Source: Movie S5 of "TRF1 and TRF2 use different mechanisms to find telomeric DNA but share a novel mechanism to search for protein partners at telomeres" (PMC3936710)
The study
The authors label purified human TRF1 and TRF2, two proteins that bind double-stranded telomeric DNA, with quantum dots and watch single molecules on DNA stretched between beads ("DNA tightropes"), asking how they search for telomeric sequence. No cells are filmed.

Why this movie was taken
It is a control with few telomeric repeats. The tightrope is made of 5.99 kb pieces joined end to end, each carrying only 10 TTAGGG repeats (Tel10). Full-length TRF2 carries red (655 nm) or green (565 nm) quantum dots, mixed in equal amounts; the dots mark the protein, and the DNA is normally left unstained for data collection. Ionic strength 125 mM, no buffer flow. Left panel: the live image, with spots arranged along a vertical line. Right panel: a kymograph that fills from left to right as the movie plays (position vertical, time horizontal). Real time about 49 s. Green scale bar 1 µm.

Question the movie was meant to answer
Where along this DNA does TRF2 sit, and how does each molecule behave over time?

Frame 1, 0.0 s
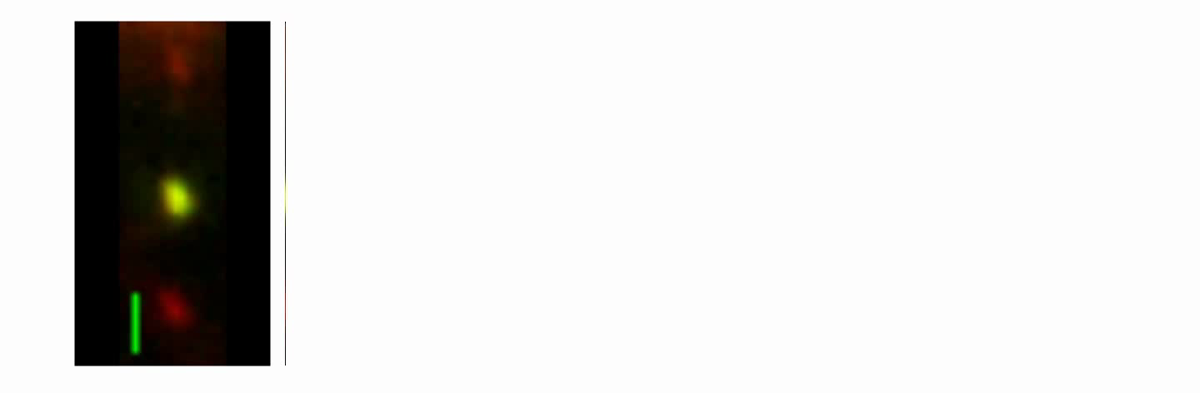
The system is a reduced telomere-recognition reaction: purified human TRF2 on a single DNA stretched between beads. TRF2 is a homodimer. From other work, its Myb domains read duplex TTAGGG, its TRFH domain holds the dimer together, and its basic N-terminus also contacts DNA without sequence preference. A molecule can therefore bind ordinary DNA weakly, slide along it by thermal diffusion, and pause or lock where it meets repeats. Here each 5.99 kb unit offers only 60 bp of target, so the experiment asks whether so short a tract can hold TRF2, and whether molecules move between tracts.

At the start, TRF2 occupies three separate places along the unstained DNA. The outer two show only the 655 nm dot and are dim; the middle one is brighter and carries both dot types, so at least two labelled TRF2 subunits lie within one diffraction-limited spot. That could be one doubly labelled dimer or several dimers gathered together. The gaps are roughly 2.2 and 1.8 µm, close to the 2.0 µm contour length of one unit, which fits binding at successive Tel10 tracts but with two intervals does not prove it. The kymograph has barely begun, so mobility and residence time are still unknown.

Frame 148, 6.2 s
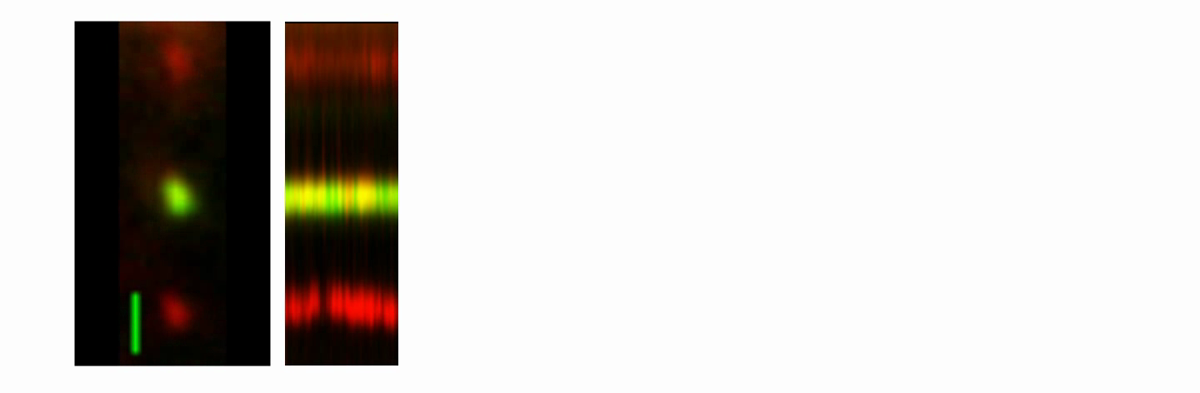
The three TRF2 complexes stay bound for the whole 6 s, and none moves from one site to the next. The middle complex behaves as if locked: its position stays level to within a few hundredths of a micrometre, as expected if its Myb domains hold sequence-specific contacts, although a fixed position alone cannot show that it sits on Tel10. Its 655 nm signal falls to about half near 2.3 s, recovers at the same place, and weakens again from about 5 s, while the 565 nm signal stays bright. The recovery in place is quantum dot blinking rather than unbinding; a fall only part of the way hints at more than one 655 nm dot there.

The lower complex is less firmly held. It shifts about 0.1 µm toward the middle one by 1.5 s, dims briefly near 2 s, then drifts back past its starting place, a range of about 0.2 µm. The middle track stays level, so this is probably local sliding rather than movement of the whole DNA. If real, it spans roughly 600 bp, ten times the repeat tract, implying excursions onto flanking DNA. The upper complex is dim but shows no obvious net movement.

A diffuse 655 nm patch sweeps past the middle complex at 2.0-2.1 s and is gone within 0.2 s, probably unbound label passing through.

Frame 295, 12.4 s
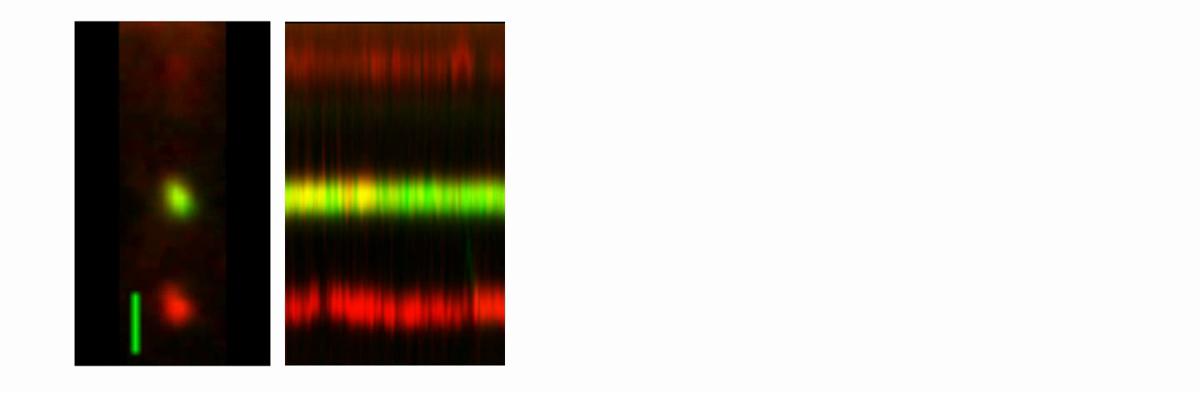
A new TRF2 arrives on the DNA and joins the lower site: this is the interval's main event. At about 10.15 s a small 565 nm spot appears between the middle and lower complexes, roughly 0.85 µm from the middle one. It moves steadily toward the lower complex, covers about 1.1 µm (roughly 3.5 kb) in 0.75 s, reaches it near 10.9 s, and is still there at 12.4 s. The spot stays compact and on the DNA line, and it stops at an occupied site, so a TRF2 landing from solution and scanning the DNA is much likelier than label drifting by. The middle 565 nm signal does not visibly fall as it appears, but the newcomer is only about a tenth as bright, so departure from the middle complex cannot be excluded. Such a fast, one-way run may be weakly bound sliding or hopping; a single run cannot distinguish diffusion from a residual push by the liquid.

The lower complex lies about 0.1 µm farther out from 6 to 9.7 s, dims, and slips back toward the middle by 10.1 s. This comes before the newcomer reaches it, so the arrival did not cause the shift.

The middle complex stays fixed, with its 655 nm signal at roughly half its early level since 5 s: one of several 655 nm dots may be dark or lost. The upper complex brightens and broadens near 10 s, then fades almost completely from about 10.7 s; blinking and unbinding cannot yet be separated.

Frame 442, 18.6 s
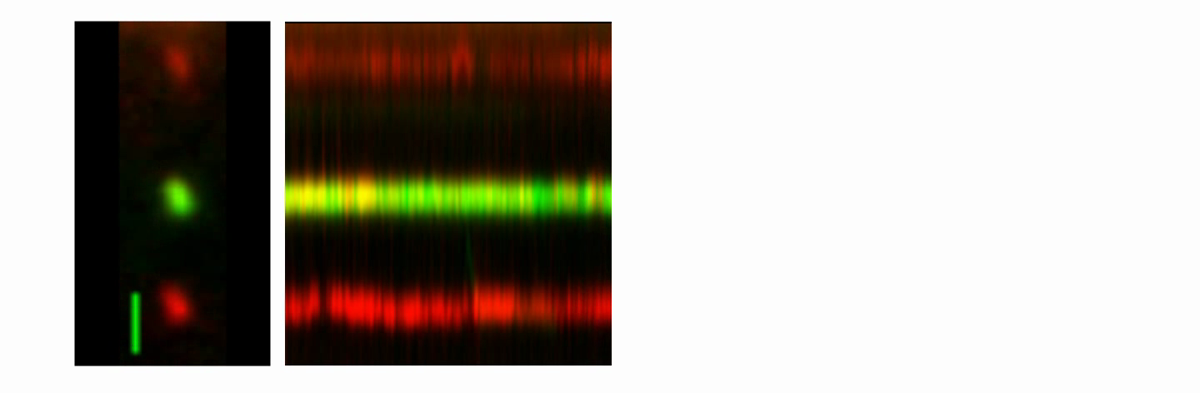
The newly arrived TRF2 stays at the lower site for about 4.4 s, then its 565 nm signal goes out within one or two video frames (under 0.1 s) at 15.3 s. The resident 655 nm complex remains almost level throughout, while the newcomer drifts roughly 0.1-0.2 µm farther from the middle in the last second or so. The two are therefore probably not rigidly joined; the newcomer may sit on neighbouring DNA, or be loosely paired with the resident. The sudden end could be unbinding or a dot going dark, and no 565 nm spot is seen leaving along the DNA. The resident stays steady for seconds afterwards, so its calm does not depend on the newcomer.

The middle complex keeps its position. Its 655 nm signal goes nearly dark from about 14.1 to 15.0 s, partly returns, darkens again near 16.7 s, and is strong near 17.5 s. Repeated recovery at the same place favours blinking over loss, although replacement by a new molecule is not excluded. Its 565 nm signal weakens between about 14.5 and 18 s but never goes out, so the site is never empty of label.

The lower complex's 655 nm signal dims from about 13 to 16 s and then recovers in place. The upper complex, very weak until about 15 s, brightens again at its old position, so its fading was probably blinking or defocus; rebinding at that site is possible. None of the three established complexes crosses to another site.

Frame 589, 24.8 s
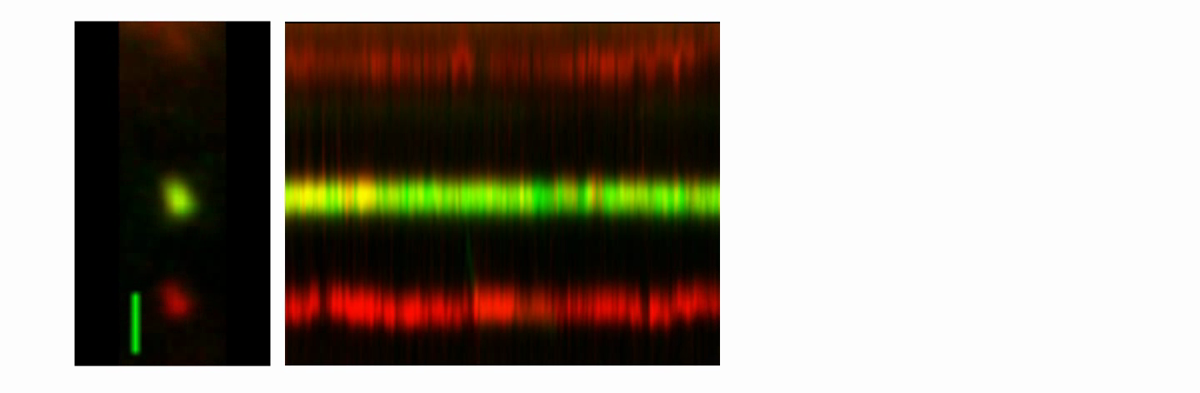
TRF2 remains bound at the middle site, while both outer complexes now shift locally along the DNA. The middle complex holds its position with the 565 nm label lit throughout, and a flickering 655 nm contribution persists, so it still behaves as one locked assembly with blinking dots.

The lower complex, level until about 19.5 s, moves nearly 0.1 µm farther from the middle one, dims briefly near 20.4 s and stays there until about 21.8 s. It then moves back toward the middle by 0.15-0.2 µm within about 0.6 s and remains near that new position to 24.8 s. The motion is thus a pair of quick shifts separated by pauses. The upper complex starts to move at about 20 s while still bright: it shifts a few tenths of a micrometre away from the middle in steps, makes a short return near 22.2 s, then fades from about 23.5 s.

The upper complex makes that return toward the middle while the lower one moves in the opposite sense along the DNA, and the middle one stays level. This argues against rigid drift of the whole DNA. Independent short-range sliding on flanking sequence is probable, though local DNA flexing could contribute. Neither reaches another occupied site.

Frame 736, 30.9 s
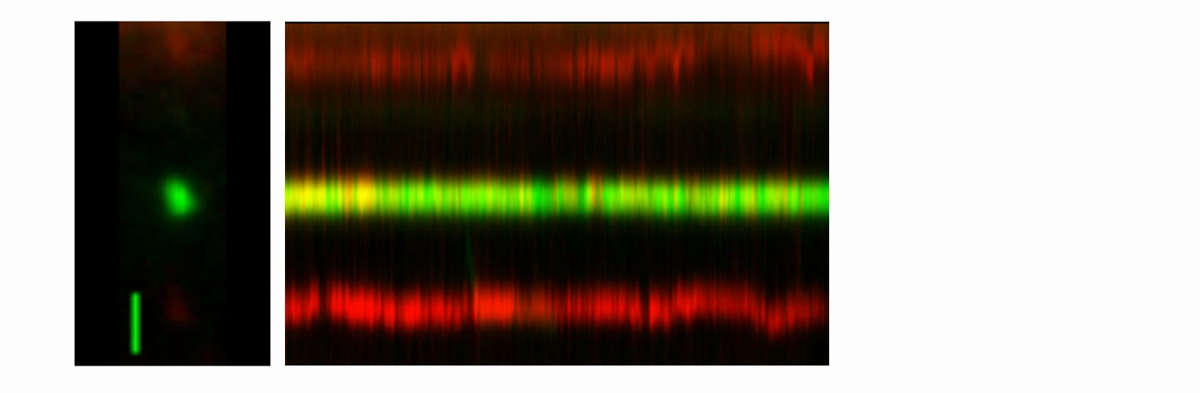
Both outer TRF2 complexes now scan back and forth over short stretches of DNA, while the middle one stays locked. The lower complex holds steady until about 26.5 s, then slips roughly 0.3 µm away from the middle within about 1.5 s, and creeps most of the way back by 30 s. That spans nearly 1 kb, far beyond a 60 bp repeat tract, so it probably slides on flanking DNA through weak, sequence-independent contacts.

The upper complex, dim around 25-26 s, reappears near 27 s displaced away from the middle. It makes a quick excursion to about its old position near 30 s, then lies farther out again at 30.9 s. The different timing and reversals favour independent sliding over shared DNA motion, although local flexing remains possible.

The middle complex keeps its 565 nm signal, but its flickering 655 nm contribution has faded by 30.9 s. The lower complex also dims then; blinking is likely for both. Neither outer complex reaches another occupied site.

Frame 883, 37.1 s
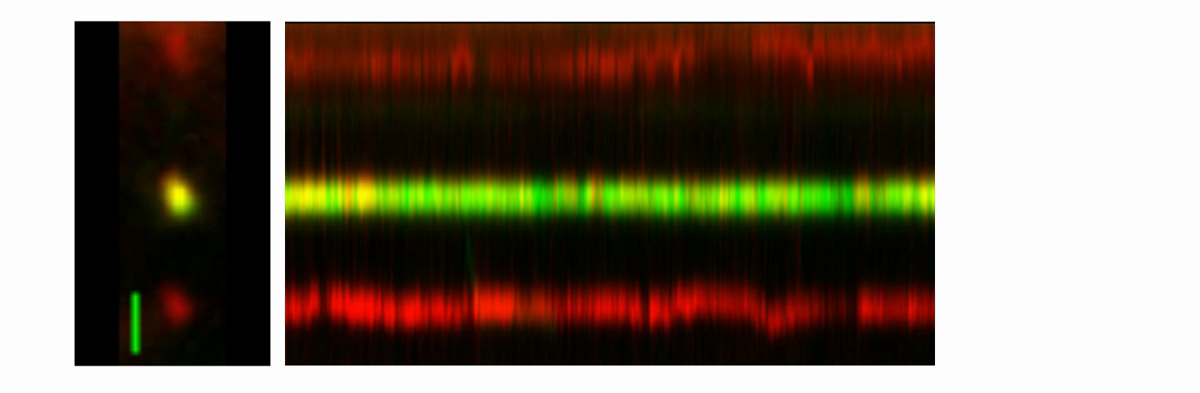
All three sites still carry TRF2, and the outer complexes settle after their earlier scanning. The lower complex is nearly dark from about 31 to 32.6 s, then returns abruptly at its usual position and stays almost level to 37.1 s. The simplest explanation is that the same dimer stayed bound while its dot was dark; replacement at that place is possible. The upper complex stops making large excursions but remains about 0.2-0.3 µm farther from the middle than at the start, wavering by about 0.1 µm, so it has paused near a new position rather than returned to a fixed one. That pause need not mark a repeat tract.

The middle complex remains locked. Its 655 nm signal is nearly absent from about 30.8 to 32.3 s and returns at almost the same moment as the lower complex's, while its 565 nm signal dims by about a quarter and takes until about 34 s to recover. A shared focus change could explain the paired recovery, but the middle and lower spots do not broaden and the upper complex stays as bright as before. Coincidental blinking is therefore the better reading, without being certain. No complex moves between sites.

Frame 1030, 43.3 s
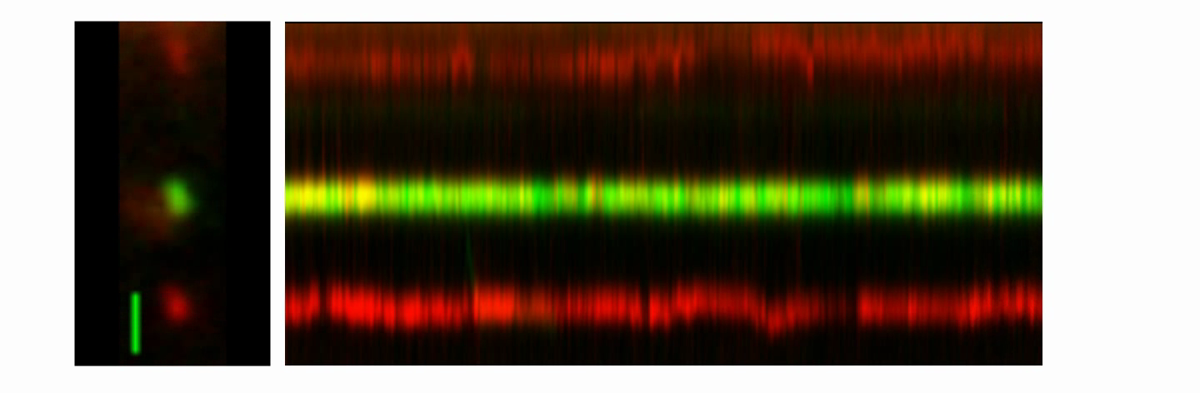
TRF2 stays bound at all three sites, with the middle complex still locked and the lower one resuming small movements after its pause. The lower complex holds level until about 39 s, then wavers and settles roughly 0.1-0.15 µm nearer the middle one by 42-43 s. That is only a few hundred base pairs, probably thermal sliding on flanking DNA, though a shift this small could also include DNA flexing. The upper complex remains paused, dim and slightly outward of its starting place.

The middle complex keeps its 565 nm signal, while its 655 nm contribution drops near 39 s, returns by 40 s, flickers, and is weak again at 43.3 s. The lower complex stays bright at 39 s, so these dips favour blinking over a shared focus change, without settling the cause of the earlier joint dimming.

Diffuse 655 nm label near the middle site at 43.3 s is probably unbound TRF2 or free dots; no new lasting track has formed.

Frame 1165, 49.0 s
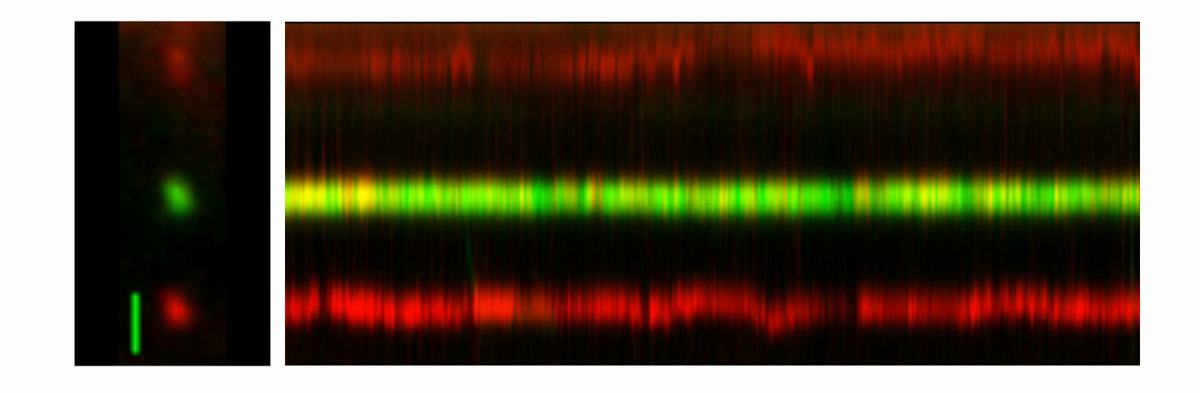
All three TRF2 sites stay occupied to the end, with one locked complex and two that make only local movements. The middle complex has held its position for all 49 s; its 565 nm label persists while its 655 nm signal flares near 44 s, flickers, and is weak again at 49.0 s, as expected from blinking on a stably bound assembly. The lower complex moves back about 0.1 µm away from the middle one near 43.8 s. In the last second the upper complex leaves its pause and shifts roughly 0.2 µm toward the middle, close to its starting place, so its outer position was not a permanent trap.

A large, mainly 565 nm-labelled body appears beside the DNA at 48.0 s and is gone by the next moment, leaving no lasting track. That is what label in solution looks like here: off the DNA line and gone in under 0.1 s. The small 565 nm spot of 10-15 s behaved quite differently, running along the DNA and then stopping for seconds, so its reading as a scanning TRF2 stands.

Overall, TRF2 persists at three spaced sites consistent with Tel10 tracts, no established complex moves between them, and one extra TRF2 joins the lower site for a few seconds. With the DNA sequence unmarked, the assignment to Tel10 remains an inference.

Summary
TRF2 is a dimer that binds duplex DNA. From other work, its Myb domains read TTAGGG and its basic N-terminus adds non-specific electrostatic contacts with DNA [PMC10838314], so a molecule can slide on ordinary DNA and pause on repeats. Here labelled TRF2 occupies three sites about 2.2 and 1.9 µm apart, and these stay occupied for 49 s, apart from dark gaps. The middle complex, carrying both dots, stays fixed; its 655 nm signal halves at about 5 s, goes nearly dark near 14.5 and 31-32 s and recovers each time, mostly blinking, while its 565 nm signal never goes out. The outer complexes, showing mainly 655 nm label, move locally. The lower one wavers in the first 6 s, shifts quickly near 22 s, slips about 0.3 µm at 26.5-28 s, creeps back, darkens at 31-32.6 s and reappears in place. The upper one shifts outward from about 20 s, pauses about 0.25 µm out, then moves back in the last second. Thermal sliding on flanking DNA is the likeliest cause; DNA flexing may contribute. One more TRF2, with a 565 nm dot, appears between the middle and lower sites at 10.15 s, runs about 1.1 µm along the DNA in 0.75 s, and stays at the lower site until 15.3 s.

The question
The movie answers this partly. It shows three persistent positions: the middle track is level throughout the 49.0 s kymograph, while the outer tracks wander by up to about 0.3 µm (lower track in the 37.1 s frame). No established complex reaches another site, but a newcomer travels through the DNA between two sites and stops at one of them. One Tel10 unit is 2.0 µm at full length, or about 1.8 µm at the roughly 90% extension reported for similar tightropes [PMC5777247], so binding near successive short tracts is plausible. However, the DNA sequence is unmarked, there are only two intervals, and the dim upper complex is poorly localised. Blinking also hides possible unbinding and replacement. Full residence times of the three complexes are unknown because all were present at the start and the end.

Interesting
First, the arriving TRF2 scans bare DNA fast and stops where another TRF2 already sits, which suggests that a repeat tract, the resident protein, or both can capture it. It drifts 0.1-0.2 µm past the level resident before its signal vanishes in under 0.1 s, so they were probably not rigidly joined. Confidence is high that it moved along the DNA and stopped, low for what captured it and for whether it unbound or went dark; test with many arrivals at occupied and empty marked tracts, and on repeat-free DNA.

Second, the immobile middle complex may hold several dimers. Its 565 nm signal is about ten times the newcomer's and never falls below about 60% of its usual level, whereas 565 nm tracks in another movie of this study blink down to 5-20%. Several dimers may grip DNA more firmly than one, or its site may differ. Confidence is moderate for several 565 nm dots, since dots differ in brightness and focus, and low for the link to immobility; count dots and compare mobility over many complexes.

Third, the lower complex makes excursions of up to roughly 1 kb yet returns, far beyond 60 bp of repeats. A short tract may recapture a sliding dimer, or DNA flexing may mimic this. Confidence is moderate for the movement, low for recapture; test with repeat-free DNA, marked Tel10 positions and fixed fiducial dots on the DNA.

